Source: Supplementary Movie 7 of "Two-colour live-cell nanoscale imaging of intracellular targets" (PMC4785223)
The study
The authors test a pair of membrane-permeable dyes, ATTO590 and SiR, attached to Halo- and SNAP-tagged proteins, for two-colour STED super-resolution imaging inside living cells.

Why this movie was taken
It tests the dye pair on two parts of one organelle, the endoplasmic reticulum (ER). A living COS-7 cell (monkey kidney, fibroblast-like) expresses Halo-Sec61β (ER membrane), labelled with ATTO590, and SNAP-KDEL (ER lumen), labelled with SiR. Another movie uses the reverse dye assignment. Colours are not stated for this movie; by the paper's convention elsewhere, ATTO590 (membrane) is green and SiR (lumen) magenta. Single panel, 10.24 × 10.24 µm field, 20 nm pixels, 22 °C. The two colours are scanned line by line, about 2 s per two-colour frame; the printed clock, read as min:s, runs from 00:00 to 03:58. Scale bar 2 µm. Images were deconvolved and corrected for bleaching, so brightness over time is not raw.

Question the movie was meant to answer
How are the two labels arranged relative to each other in the ER, and what happens to the network and to each signal during repeated imaging?

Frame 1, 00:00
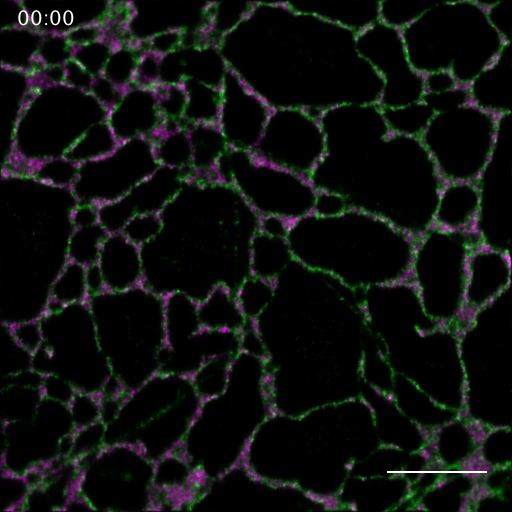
This is the peripheral ER of a COS-7 cell: one continuous membrane enclosing one continuous lumen, spread as tubules that join at three-way junctions and widen into flatter patches. Halo-Sec61β, a tail-anchored translocon subunit, marks the membrane; SNAP-KDEL marks the lumen, where retrieval from the Golgi keeps it. In other work, reticulons and REEPs curve the tubules, atlastins fuse them, and microtubule motors pull out new ones. The movie asks whether STED can separate a membrane from contents only tens of nanometres away, and whether network and labels withstand repeated scanning; 22 °C probably slows remodelling.

At the start the ER is intact and well connected, with tubules enclosing polygons of cytosol up to about 3 µm wide and no sign of fragmentation or swelling into vesicles. Assigning the dyes by the paper's convention, KDEL is richest in the widened junctions and patches, while Sec61β often borders them and dominates the thinnest tubules, as expected if narrow tubules hold little lumen per membrane area. Both signals are grainy, so gaps may reflect sparse labelling rather than true domains. A few tubules end blindly inside polygons; they could be growing, retracting or leaving the focal plane, which one frame cannot decide.

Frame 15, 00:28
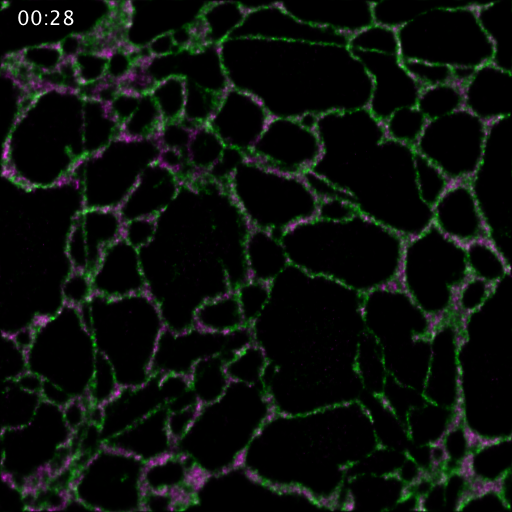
The ER stays continuous but remodels quickly, sending thin, straight tubules across existing polygons. One advances at roughly 0.8-1.0 µm/s from 00:02, crosses the largest polygon in about 4 s, and remains at 00:28, subdividing that space. On the KDEL-rich side, another appears at 00:16 and runs about 5 µm in 6 s, through or over several polygons, then stays. Such speed and straightness fit motor-driven sliding along existing microtubules, the main form of ER motility in cultured cells (PMC7090928); microtubules are unlabelled here, but 22 °C has clearly not frozen the process.

Not every tubule lasts. Beside the long one, a KDEL-containing tubule spans the same polygon, about 1.5 µm, within 2 s at 00:16, then breaks by 00:20 and recoils to a stub. On the opposite side, one spans a large polygon by 00:04, then its far end pulls back until it joins the nearer wall. From 00:18 another links that polygon's wall to a junction, closing a narrow new polygon by 00:24; atlastin-type fusion probably secures it.

The long tubules carry mostly Sec61β, whereas the broken one held clear KDEL. Across the field KDEL falls by about a fifth relative to Sec61β, probably bleaching left after correction.

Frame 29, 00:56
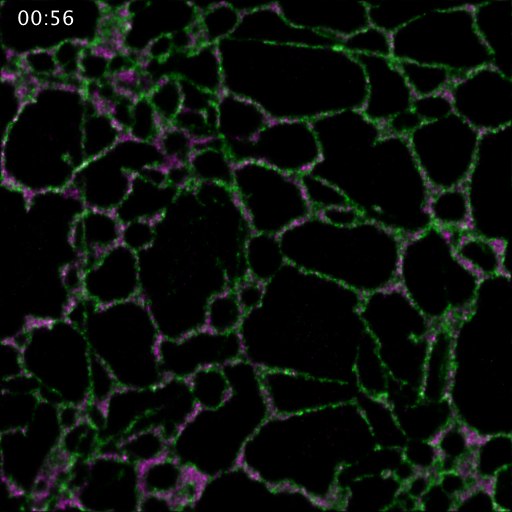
The ER is now removing loops as well as adding them. The narrow polygon closed off by 00:24 disappears by about 00:42: its new tubule's lower end slides along the adjoining ring to the next junction, and the tubule then merges with its neighbour. That fits ring closure by junction sliding, probably driven by membrane tension, and suggests the end was truly fused.

Growth continues alongside. In the large central polygon a process emerges by 00:38, first as a short double strand, and spans about 1.7 µm within seconds. Its tip touches the opposite tubules on and off between 00:44 and 00:52 but stands just short of them at 00:56, so contact has not become a lasting fusion. Other thin tubules, including one running down from a ring junction around 00:38, come and go, which could be retraction or movement out of focus.

KDEL-rich membrane beside that ring swells briefly into a patch around 00:38, then thins around the reshaped ring, suggesting lumen contents redistribute within seconds. Both labels remain distinct, and the ER shows no fragmentation.

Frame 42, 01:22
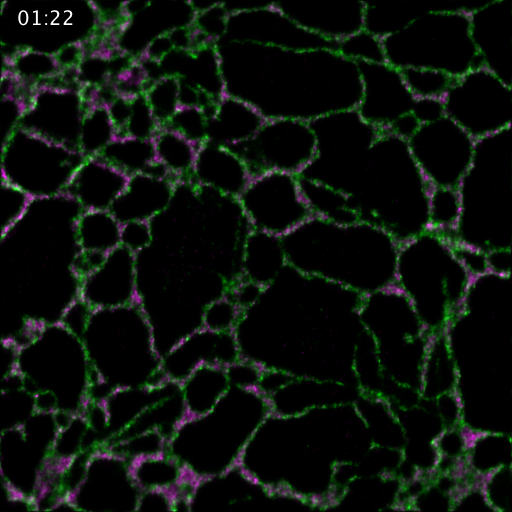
The ER extends another tubule across the large polygon on the KDEL-rich side of the field. The blind tubule at 00:56 beside that polygon first reaches its wall, by about 01:02. From about 01:04 a process in line with it projects beyond the wall. Its tip covers about 1 µm in 4 s, then slows near the far wall and appears joined to it by 01:22, dividing the polygon. Fast extension followed by a slower final approach would fit motor-driven pulling and then tethering and fusion, though neither machinery is labelled.

A short stub at the polygon's lower corner likewise lengthens out of the field within about 2 s, by 01:04, so a stub that looks idle can resume growth.

Both extensions contain clear KDEL signal. Luminal protein probably enters quickly where a wider, KDEL-rich reservoir feeds the tubule.

On the opposite side, a ring narrows markedly, so loop loss continues alongside growth, without fragmentation.

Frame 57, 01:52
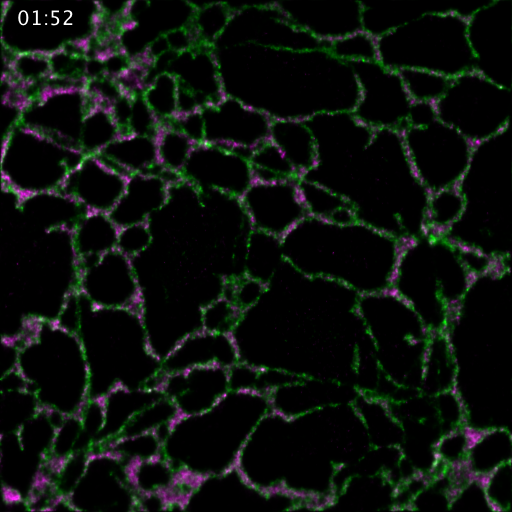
The ER now shows retraction clearly. On the KDEL-rich side, the tubule leaving the field from a three-way junction has a free end by about 01:36. It then loses about half of its visible ~1 µm within 2 s and shortens more slowly to a stub on a KDEL-rich junction, so its lumen probably drained back as the membrane recoiled. A recoil that starts fast and slows fits release of a stretched tubule; loss of a distant attachment, or motor release, could explain it. A different side branch enters the same cytosolic space by 01:52.

Elsewhere, a blind tubule near the central ring meets the neighbouring wall by about 01:36 and stays connected, while the adjacent ring becomes subdivided. Conversely, a small ring on the opposite side opens, and a loop at that edge is replaced by a KDEL-containing patch.

The tubule that divided the polygon at 01:22 persists, but its tip intermittently appears short of the wall, so the fusion inferred earlier is less certain. Both labels still outline an unfragmented network.

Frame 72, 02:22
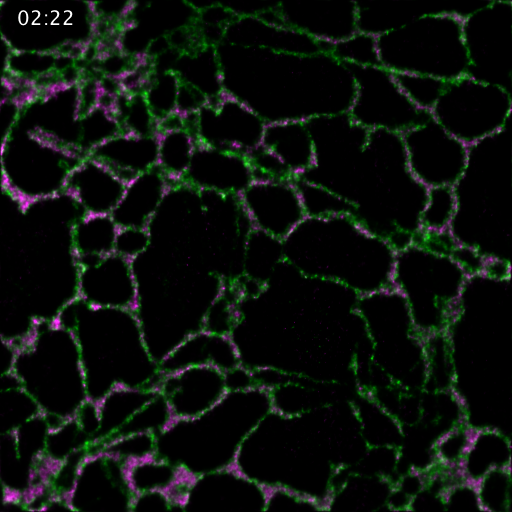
The ER now releases connections as well as making them. The tubule thought to divide the KDEL-rich polygon draws back from the far wall, first by a narrow gap near 02:08 and then by roughly 0.2-0.3 µm at 02:22. The fusion inferred at 01:22 was therefore probably tethering or close apposition, although a fused junction could also have broken. Its slow, partial retreat contrasts with the earlier rapid recoil and suggests the tubule is still held along its length. It stays thick and full of KDEL, so its lumen has not drained.

Below it, the side branch seen at 01:52 shortens within seconds and is gone by about 02:02. Farther down, a KDEL-filled tubule over 1 µm long bridges from beyond the field to a network junction at 02:16, then breaks by 02:18, so even a full-length, lumen-filled link can last only seconds. Centrally, a thin tubule bordering a triangular polygon now ends blindly and the tiny ring beside it has vanished, probably through detachment and ring closure.

Elsewhere, a small ring narrows and junctions shift, while a KDEL-rich patch at the edge of the field opens around a hole. Both labels still trace an unfragmented network.

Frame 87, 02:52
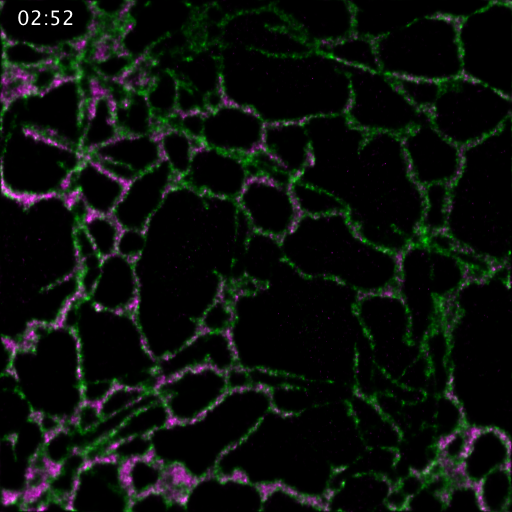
The lumen marker now begins to fail on one side while the membrane stays. In the network opposite the KDEL-rich region, KDEL relative to Sec61β had held steady for over a minute but falls by nearly half from about 02:26, whereas Sec61β dims only slightly and its tubules do not blur. Defocus alone therefore cannot explain it. Luminal dye bleached during scanning, with poor resupply from distant lumen, probably contributes; loss of luminal protein is also possible.

Remodelling continues in the KDEL-rich region. The long, thin, Sec61β-dominated tubule present there since about 00:20 doubles its Sec61β signal between 02:28 and 02:34, through thickening, a second tubule beside it, or movement into focus. Beside it, KDEL-rich membrane opens into an arch by about 02:42, probably as sheet-like membrane rearranges into tubules. Below, a second strand separates from the wall of a small ring by 02:48, leaving a narrow new space. Another blind tubule, about 0.7 µm long, has entered the neighbouring cytosol since about 02:40.

The thick blind tubule keeps nearly its full length. Centrally, the thin tubule left blind at 02:22 meets the polygon wall again, so that detachment was reversible.

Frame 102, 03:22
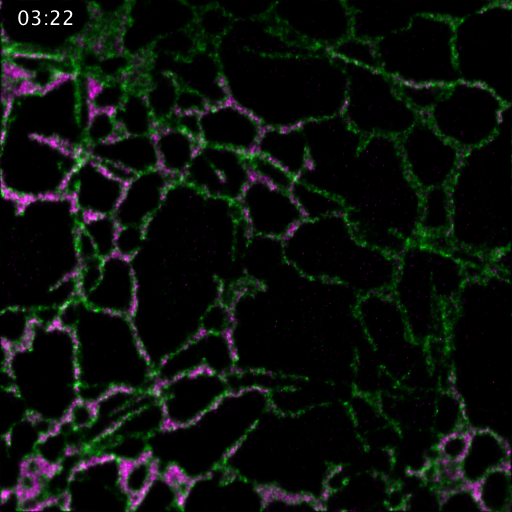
The lumen marker nearly disappears from the network opposite the KDEL-rich region, although the membrane there remains connected. By 03:22 its KDEL signal is about a quarter of its 02:22 value, while Sec61β has lost little more than a tenth. The central network still holds KDEL, so the change from KDEL-bearing to KDEL-poor tubules takes little more than 1 µm. Such a border suggests poor luminal exchange between neighbouring regions, perhaps through narrowed or interrupted tubules, because a freely mixing lumen should even out; uneven bleaching could also contribute.

In the KDEL-rich region, a straight tubule appears by 02:56, spanning about 1.5 µm from a junction to beyond the field, and persists. It is as fast as earlier motor-like extensions, though an existing tubule swinging into focus is possible. The thick blind tubule draws back about 0.25 µm after 02:58.

Not every extension survives. A thin process projects about 0.6 µm through a nearby polygon wall by 03:08 and is gone by 03:16. In the central network, a short KDEL-containing stub enters a polygon.

The KDEL-rich arch closes into a small ring by about 03:08, while the broad patch beside it also loses KDEL. On the opposite side, a polygon rounds up as its outer junction moves into view, which fits tension-driven junction sliding.

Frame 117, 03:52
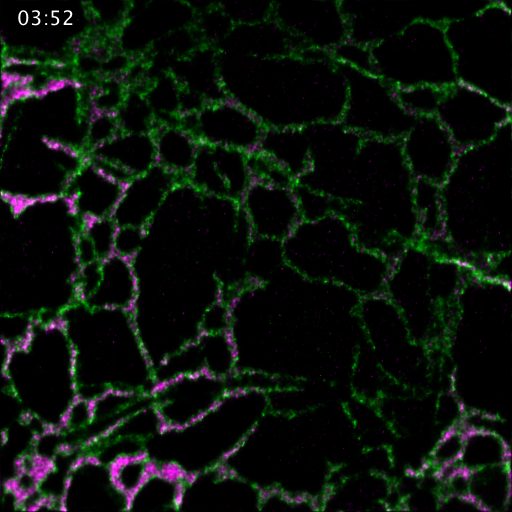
KDEL loss now spreads into the central network. Its KDEL signal relative to Sec61β halves between 03:22 and 03:52, most steeply after about 03:34, while its Sec61β stays level; the patch beside the long Sec61β-rich tubule fades too. KDEL holds in patches at the KDEL-rich edge and in the lower network, where lumen continues beyond the scanned area, and recovers slightly on the opposite side. One region failing after another suggests that bleached lumen is refilled unevenly, or that lumen connections close off, rather than one uniform fading. Bleaching correction prevents any firm claim about amount.

The ER is also shedding blind ends and loops. The thick blind tubule slides back about 0.25 µm, mostly after 03:46, while keeping its lumen signal, which fits slow loss of holding along its length. The blind tubule lower down disappears. Centrally, a strand detaches from its junction and a triangular polygon opens, while a gap in a neighbouring polygon wall closes.

Elsewhere, a KDEL-rich ring thickens and joins the adjacent patch by about 03:36. On the opposite side, the rounded polygon becomes angular, and a strongly labelled, straight tubule emerges from a diffuse strand by 03:42, perhaps under tension or coming into focus. The membrane network remains unvesiculated.

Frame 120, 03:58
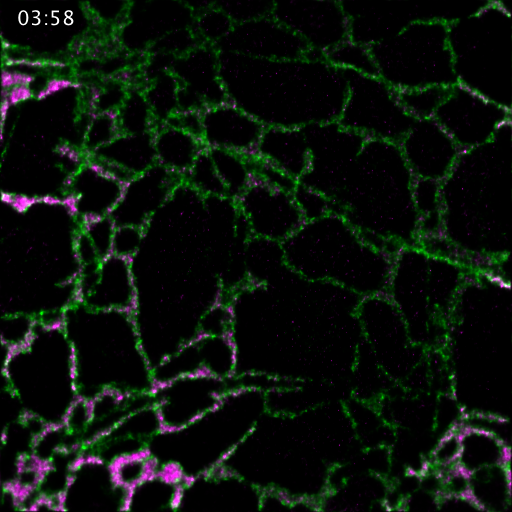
The ER is still remodelling in the last seconds. The thick blind tubule in the KDEL-rich region draws back another 0.3 µm or so in 6 s, the steady end of a retreat that began near 03:48, and its remaining lumen signal becomes patchier near the tip, consistent with holding along its length giving way. Nearby, the KDEL-rich edge patch has a thin neck between two lumen-rich lobes; the neck is gone at 03:50, present at 03:52-03:56 and faint again at 03:58, so the patch has not clearly divided.

Centrally, the strand that had detached by 03:52 spans its polygon again by 03:58, so this loss too was reversible, or partly due to focus. Meanwhile a tubule farther down ends short of its former junction.

After nearly four minutes of scanning, the ER membrane remains a branched network without vesiculation. KDEL no longer simply follows width: patches and tubules near some field edges are full of it, while a broad patch beside the long Sec61β-rich tubule and most central tubules have almost none. That pattern fits lumen refilled from outside the scanned area but poorly connected within it, which is a guess. Bleaching correction leaves true signal loss unmeasured.

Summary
The peripheral ER is one membrane around a shared lumen, and it holds its shape by balancing tubule growth and attachment against tension, detachment and loop closure. At 00:00 it was a connected mesh of tubules and small patches. By 00:28 straight tubules advancing at nearly 1 µm/s had subdivided polygons, probably pulled by microtubule motors. Loops closed as junctions slid by 00:42, and around 01:36 a released tubule recoiled about 0.5 µm in 2 s. A thick, lumen-filled tubule crossed a polygon by 01:22, drew back from the far wall by 02:22, held, then shortened markedly by 03:58, so its contact was probably tethering or short-lived fusion. Detected network length stayed nearly constant, while enclosed polygons fell by roughly a fifth to a third after 02:22, partly perhaps because thin walls dimmed.

The lumen changed more than the membrane. KDEL was present throughout the mesh until about 02:22. It then fell to about a quarter on one side by 03:22, with Sec61β down by little more than a tenth, and halved relative to Sec61β in the central network by 03:52. "Unfragmented" therefore describes the membrane; lumen continuity at late times is uncertain.

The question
Sec61β and KDEL share the same network but are not identically distributed. On average the Sec61β profile across a tubule is wider than the KDEL profile (about 180 against 140 nm in broader tubules, 110 against 100 nm in thin ones), as expected for membrane around a lumen. The dye-swapped movie shows the same order, so it belongs to the proteins rather than the dyes. KDEL per Sec61β is higher in wide membrane at the start, in line with KDEL signal following luminal thickness (PMC6314542). Grainy labelling still prevents a consistent view of two separate walls in single narrow tubules. The network remains active throughout, and both signals last to 03:58, but KDEL becomes strikingly uneven. Corrected brightness cannot give true loss, and without an unscanned control the movie cannot separate imaging effects from normal turnover; the swapped movie lasts only 38 s and ends too early to test it.

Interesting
KDEL disappears region by region, first from one side (02:26-03:22), then from the centre (03:34-03:52), with fairly sharp borders, and survives near several field edges. Unbleached luminal protein may enter from outside the scanned area while lumen exchange inside it is restricted. High confidence in the pattern and that defocus alone does not explain it, low in the cause. Raw data, an overview after scanning, luminal FRAP and a long dye-swapped movie would test it.

Late KDEL stands out in discrete, rounded lobes with relatively little Sec61β (03:58). These could be local swellings, sheet remnants or early light stress, or a few well-supplied regions scaled up by correction. Low confidence. Z-stacks and lower light dose would help.

The thick tubule stays extended for over a minute without a visible partner, then withdraws. It may be held along its length by a microtubule or another organelle. High confidence in the persistence, low in the anchor. Imaging microtubules and mitochondria, or adding nocodazole, would test this.

